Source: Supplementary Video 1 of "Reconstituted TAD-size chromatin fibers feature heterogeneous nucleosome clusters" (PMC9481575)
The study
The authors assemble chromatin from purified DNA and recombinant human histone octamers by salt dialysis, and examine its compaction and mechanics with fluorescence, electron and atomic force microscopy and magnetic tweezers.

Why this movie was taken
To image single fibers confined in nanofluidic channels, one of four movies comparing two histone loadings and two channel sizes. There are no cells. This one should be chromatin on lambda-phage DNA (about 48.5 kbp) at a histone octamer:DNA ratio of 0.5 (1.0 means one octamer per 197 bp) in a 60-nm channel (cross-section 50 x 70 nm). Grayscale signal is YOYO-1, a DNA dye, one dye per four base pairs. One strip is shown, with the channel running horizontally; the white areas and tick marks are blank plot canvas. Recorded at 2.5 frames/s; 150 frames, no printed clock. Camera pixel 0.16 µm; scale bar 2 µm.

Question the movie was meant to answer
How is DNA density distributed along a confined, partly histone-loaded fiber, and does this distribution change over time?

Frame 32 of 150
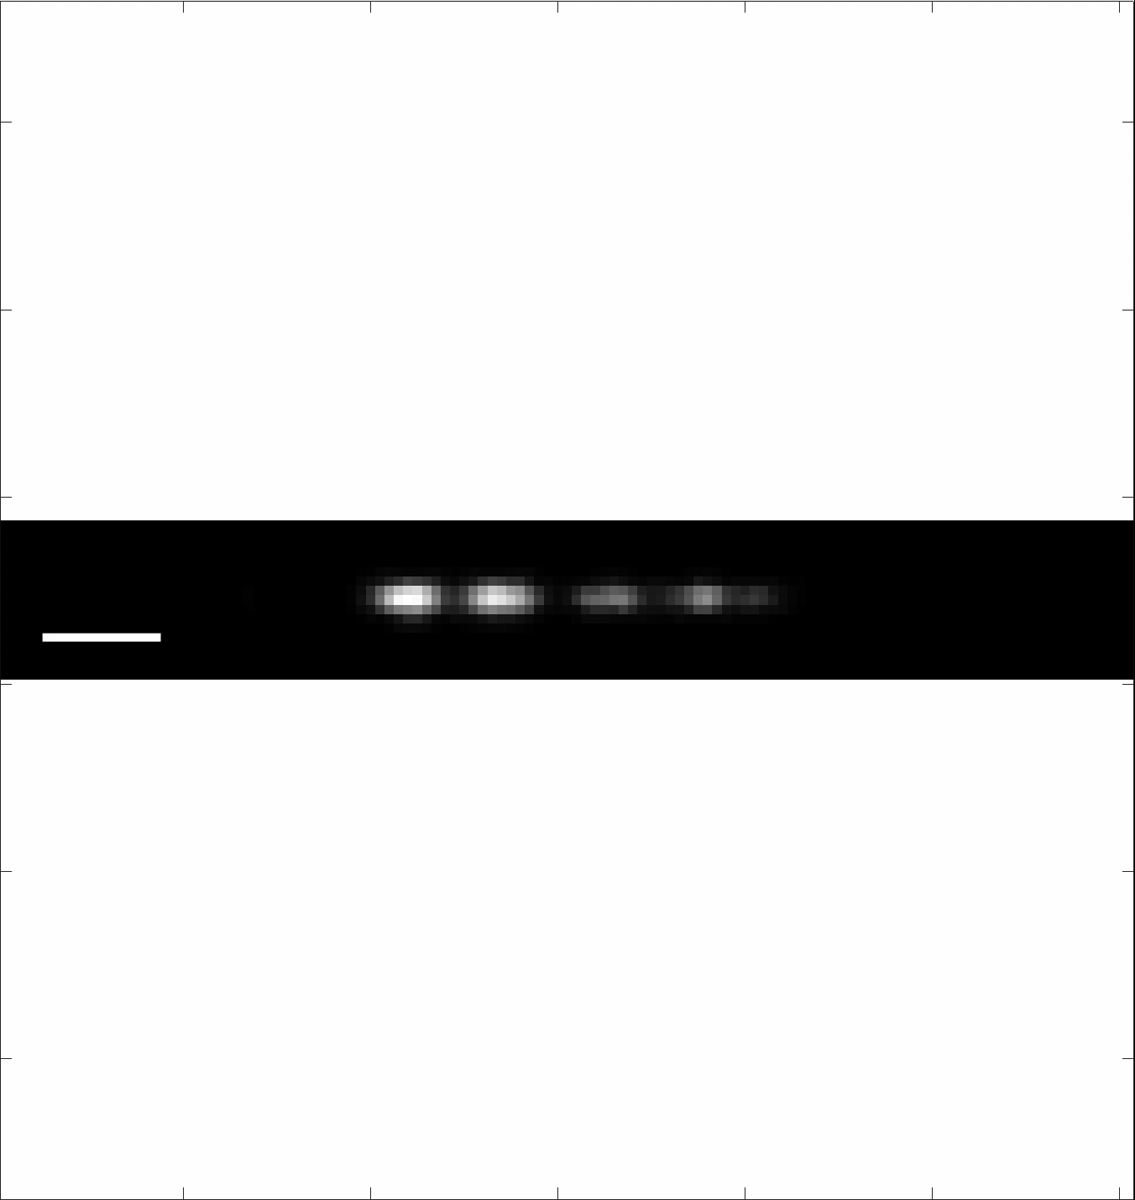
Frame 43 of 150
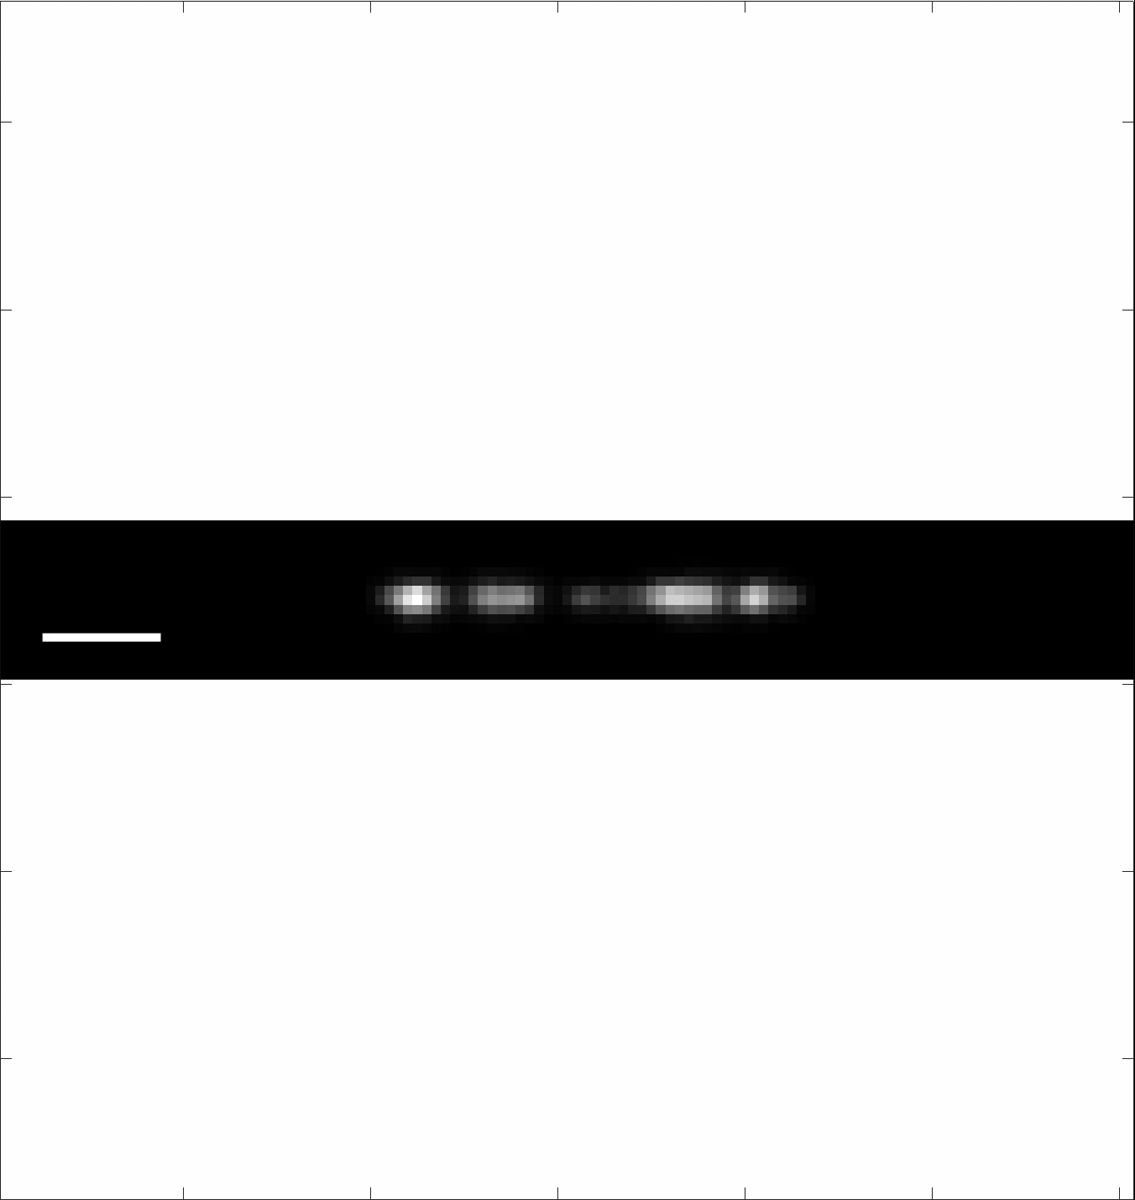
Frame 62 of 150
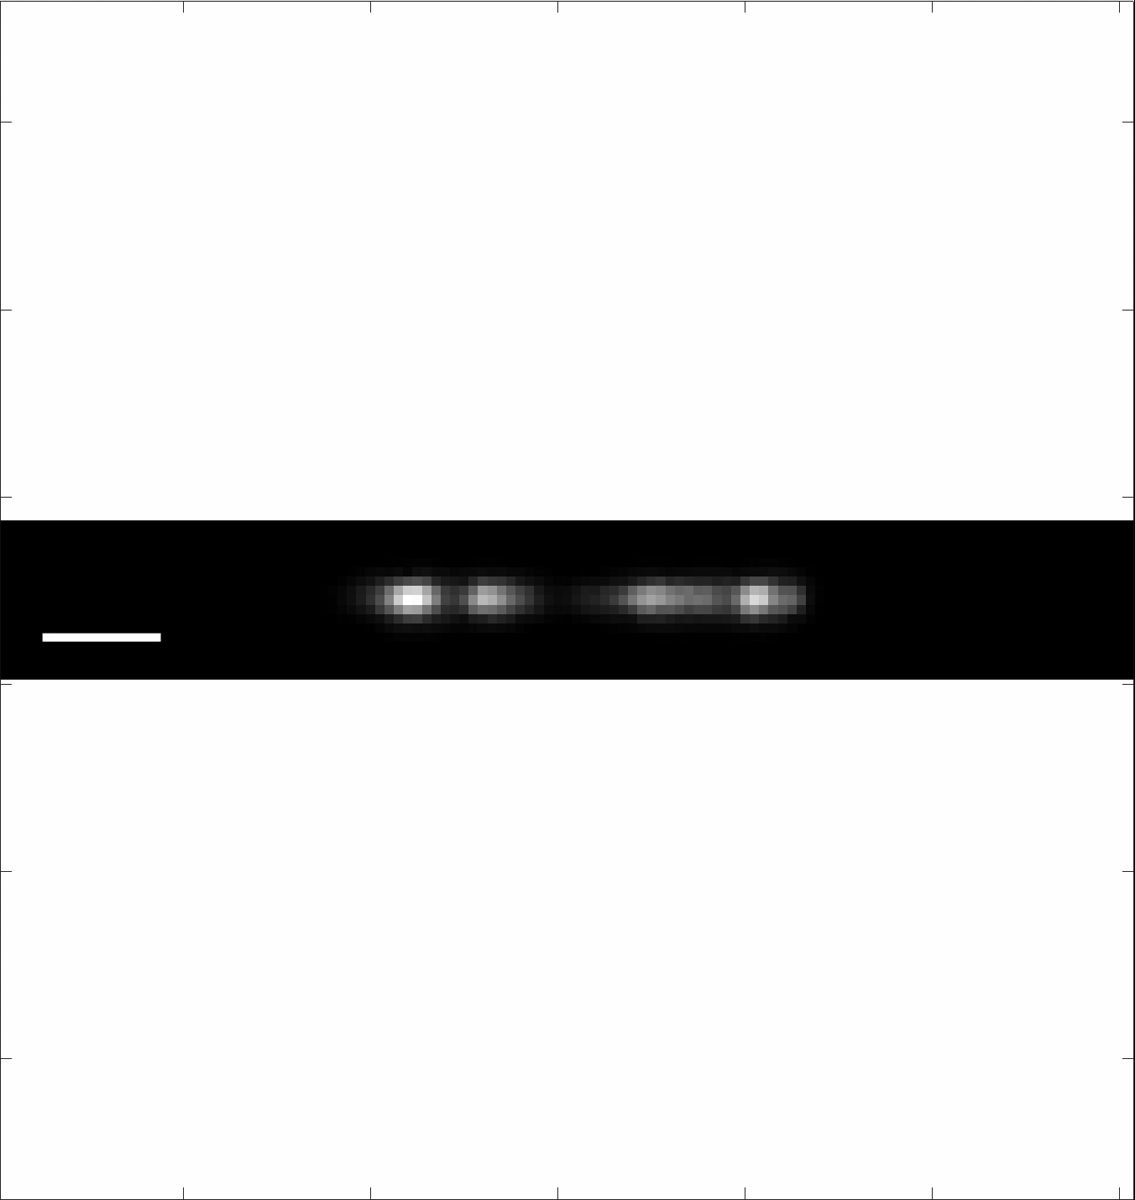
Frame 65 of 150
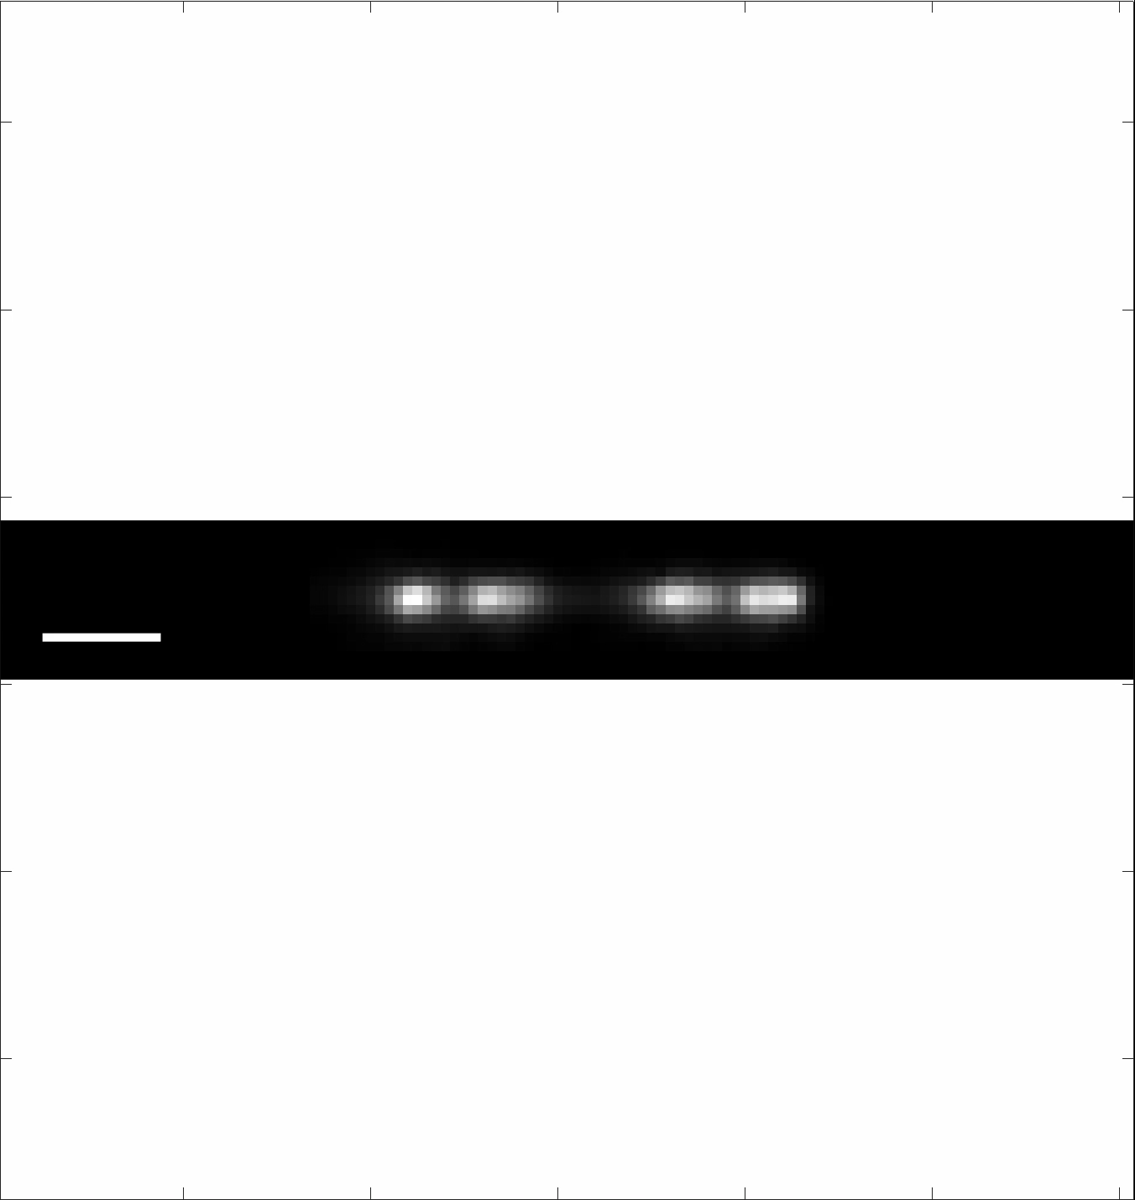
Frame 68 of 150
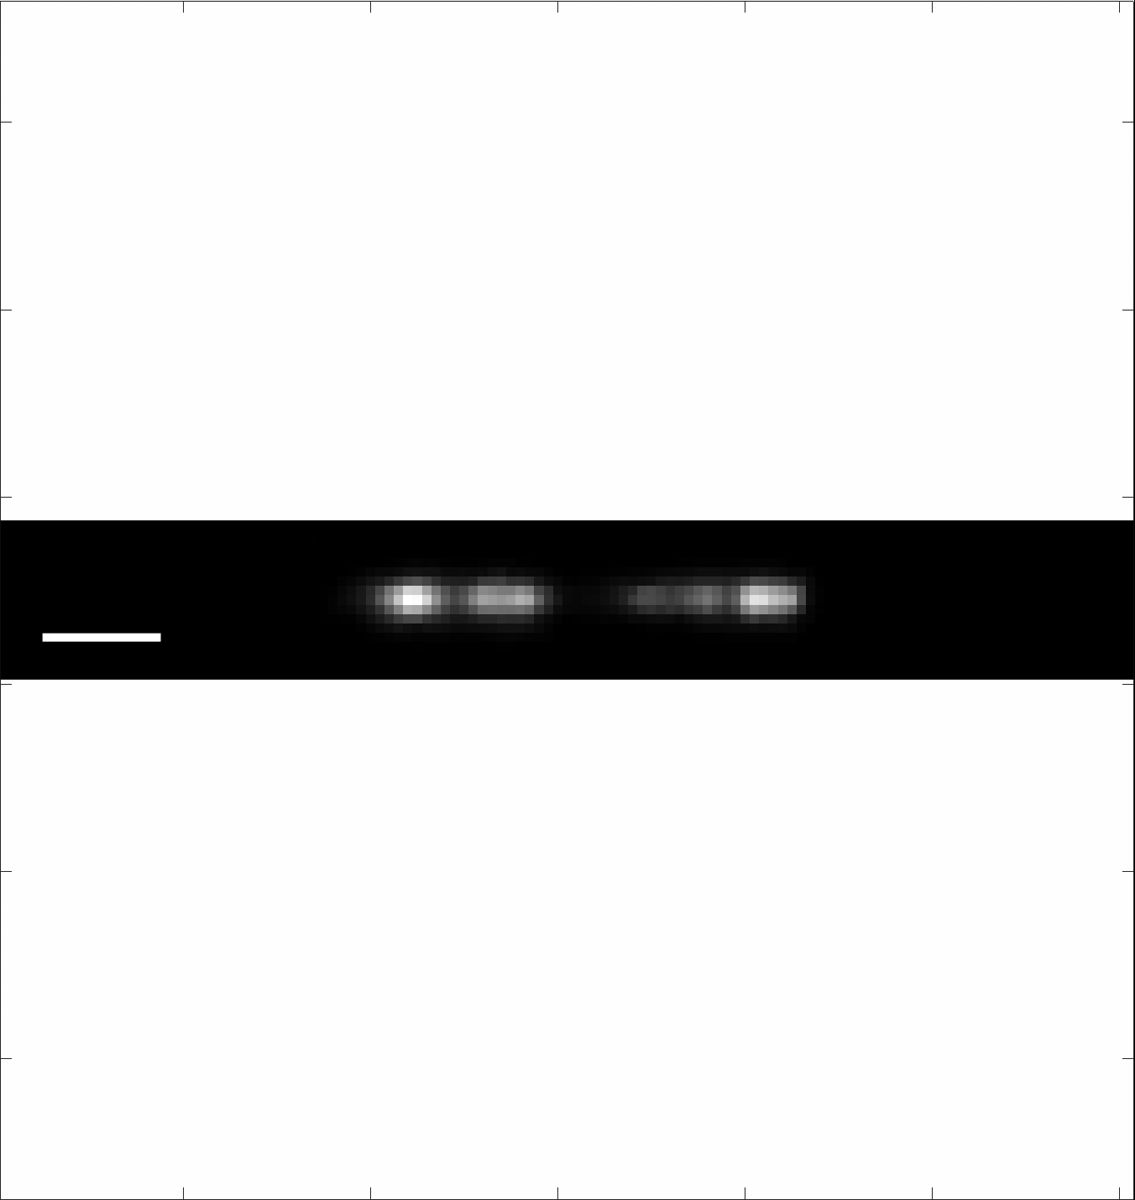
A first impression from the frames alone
The first domain loses most of its DNA share, but its end does not retract. The first focus is among the densest domains up to about frame 81, with only brief dips. From frame 87 it is usually weak, apart from returns near frames 111 and 129-132, and it is nearly absent in frames 137 and 150. The faint remnant nevertheless stays at almost the same position. If a free end had passed its DNA to the second focus, some retraction would be expected. An end that stays put while emptying suggests a wall-held tip, or that the domain was a fold or nucleosome cluster whose slack was reeled inward past a fixed point. Selective dye loss or histone loss remains possible. This slow, largely one-way trend sits beneath second-scale reversible fluctuations.

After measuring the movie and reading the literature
End clump of a chromatin fibre thins out
In one chromatin fibre held in a nanochannel, the clump at the left end drops within about four seconds to less than half its share of the displayed signal and twice partly refills, while its outer edge moves by less than one camera pixel; one such fibre cannot show whether the loss is lasting.

First, what cannot be shown. This is one fibre with one main drop, every frame is scaled to its own peak, and nothing labels its ends or histones. Allowing for slow autocorrelated fluctuation, the drop gives p=0.06-0.08. A lasting loss of DNA is therefore not established.

What is seen is a clear drop in displayed share. The left-hand clump holds 0.29 of the signal before frame 88 and 0.12 afterwards. In 54 of 63 late frames its share lies below anything in frames 1-85, and in none does it reach its earlier mean. Matched blur and four intensity transforms keep the drop. But "slow and largely one-way" misdescribes it: most of the later loss falls within about 4 seconds, frames 83-92, and the clump twice partly refills. Other clumps show exchanges of similar size.

The edge hardly moves. At matched blur it lies about 0.12 um further in, and it is inward of the early mean in 34 of 36 late low-share frames. However, dimming the clump in early frames without moving it shifts the fitted edge by up to 0.060 um and narrows the clump by up to 0.131 um. Thus the narrowing needs no retraction, and about half the edge shift may be bias. True retraction between zero and roughly one camera pixel remains possible. A clump only 0.7-0.9 um wide can dim with little edge movement, so a still edge does not point to a wall-held tip; the authors report no significant sticking.

At the main drop the neighbour gains what the clump loses, but this holds at one of three losses; later ones go mainly to the far part. The summed share of the two clumps is not conserved over the movie. Ordinary stochastic redistribution is the best single account, at about even odds; direct transfer and its mechanism are untested.

None of three other movies gives a clear repeat. The other half-loaded fibre drifts bodily, and the fully loaded ones switch back and forth.

The source paper already says that blobs change shape and stochastically associate and dissociate. Figure 1 gives only nanochannel stills, Figure 3 shows spread molecules, and the supplement captions found concern other methods. Simulations show condensates competing for one DNA. What remains is one measured example of behaviour the authors describe, of modest interest.

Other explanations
1. Slow fluctuation caught in one excursion, no lasting loss (about 50%; compatible with the lead, which does not require a lasting loss). FOR: p=0.06-0.08, two returns, comparable events in D2-D4. AGAINST: 54 of 63 late frames lie below the early minimum.
2. Display, processing and bleaching produce most of the change (20%). FOR: each frame rescaled, blur varies, later noise, dim domains exaggerated by thresholding. AGAINST: no correlation with blur (rho -0.004), the drop holds at matched blur, four transforms keep it. Uniform bleaching cannot alter D1/D2 or reverse.
3. Wall-held tip or slack reeled past a fixed point (10-15%). FOR: little movement, and D1 was already static before it emptied. AGAINST: the authors report no significant sticking; a measured inward tip shift, though part of it can come from dimming. Dimming a 0.7-0.9 um clump moves its edge little, so a near-still edge is not diagnostic. Needs end labels; not testable here.
4. Selective dye or histone loss (5%). FOR: no histone channel. AGAINST: D2 gains as D1 loses; D1 refills within seconds. Not directly testable.
5. DNA leaving the right-hand window: affects whole-fibre shares, not D1/D2.

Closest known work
Nearest: PMC9481575 (source, opened): same movie, reports stochastic association and dissociation of blobs; left as new is only the measured time course of one end clump and its edge.
PMC12725741 (opened passages): simulated protein-DNA condensates on one DNA, one growing at another's expense, including partial lambda sequence; similar competition, but different proteins, largely one-way coarsening, no nanochannel or nucleosome experiment.
PMC3057976 (opened passages): internal fluctuations and folds of bare DNA in 50-100 nm channels; no histones.
PMC3799460 (opened passages): YOYO on bare lambda DNA in nanochannels equilibrates very slowly; bears on dye exchange only.
PMC9508854 (abstract opening only): modelled fibre breaking into clutches.
The T4-chromatin nanochannel paper (ref 27), cited for similar results, was not found and not read, so priority cannot be judged.

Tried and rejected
Blur as the cause: rejected at matched transverse width. Gamma or threshold as sole cause: the tested transforms keep the sign. Repeated frames: none. Smooth one-way trend: not favoured, reversed twice. D1-to-D2 transfer throughout: rejected, 1 of 3 losses. Lasting change beyond autocorrelated fluctuation: not established, p=0.06-0.08. Narrowing as independent evidence of retraction: withdrawn, since dimming alone narrows the fit by up to 0.131 um. My earlier claim that a literally immobile end was rejected is weakened: part of the shift is dimming bias; the fit does recover a synthetic 0.479 um shift. Absolute bleaching, illumination unevenness, end identity and histone loss: not testable. Fits in frames 126 and 142 excluded from the tip tests.

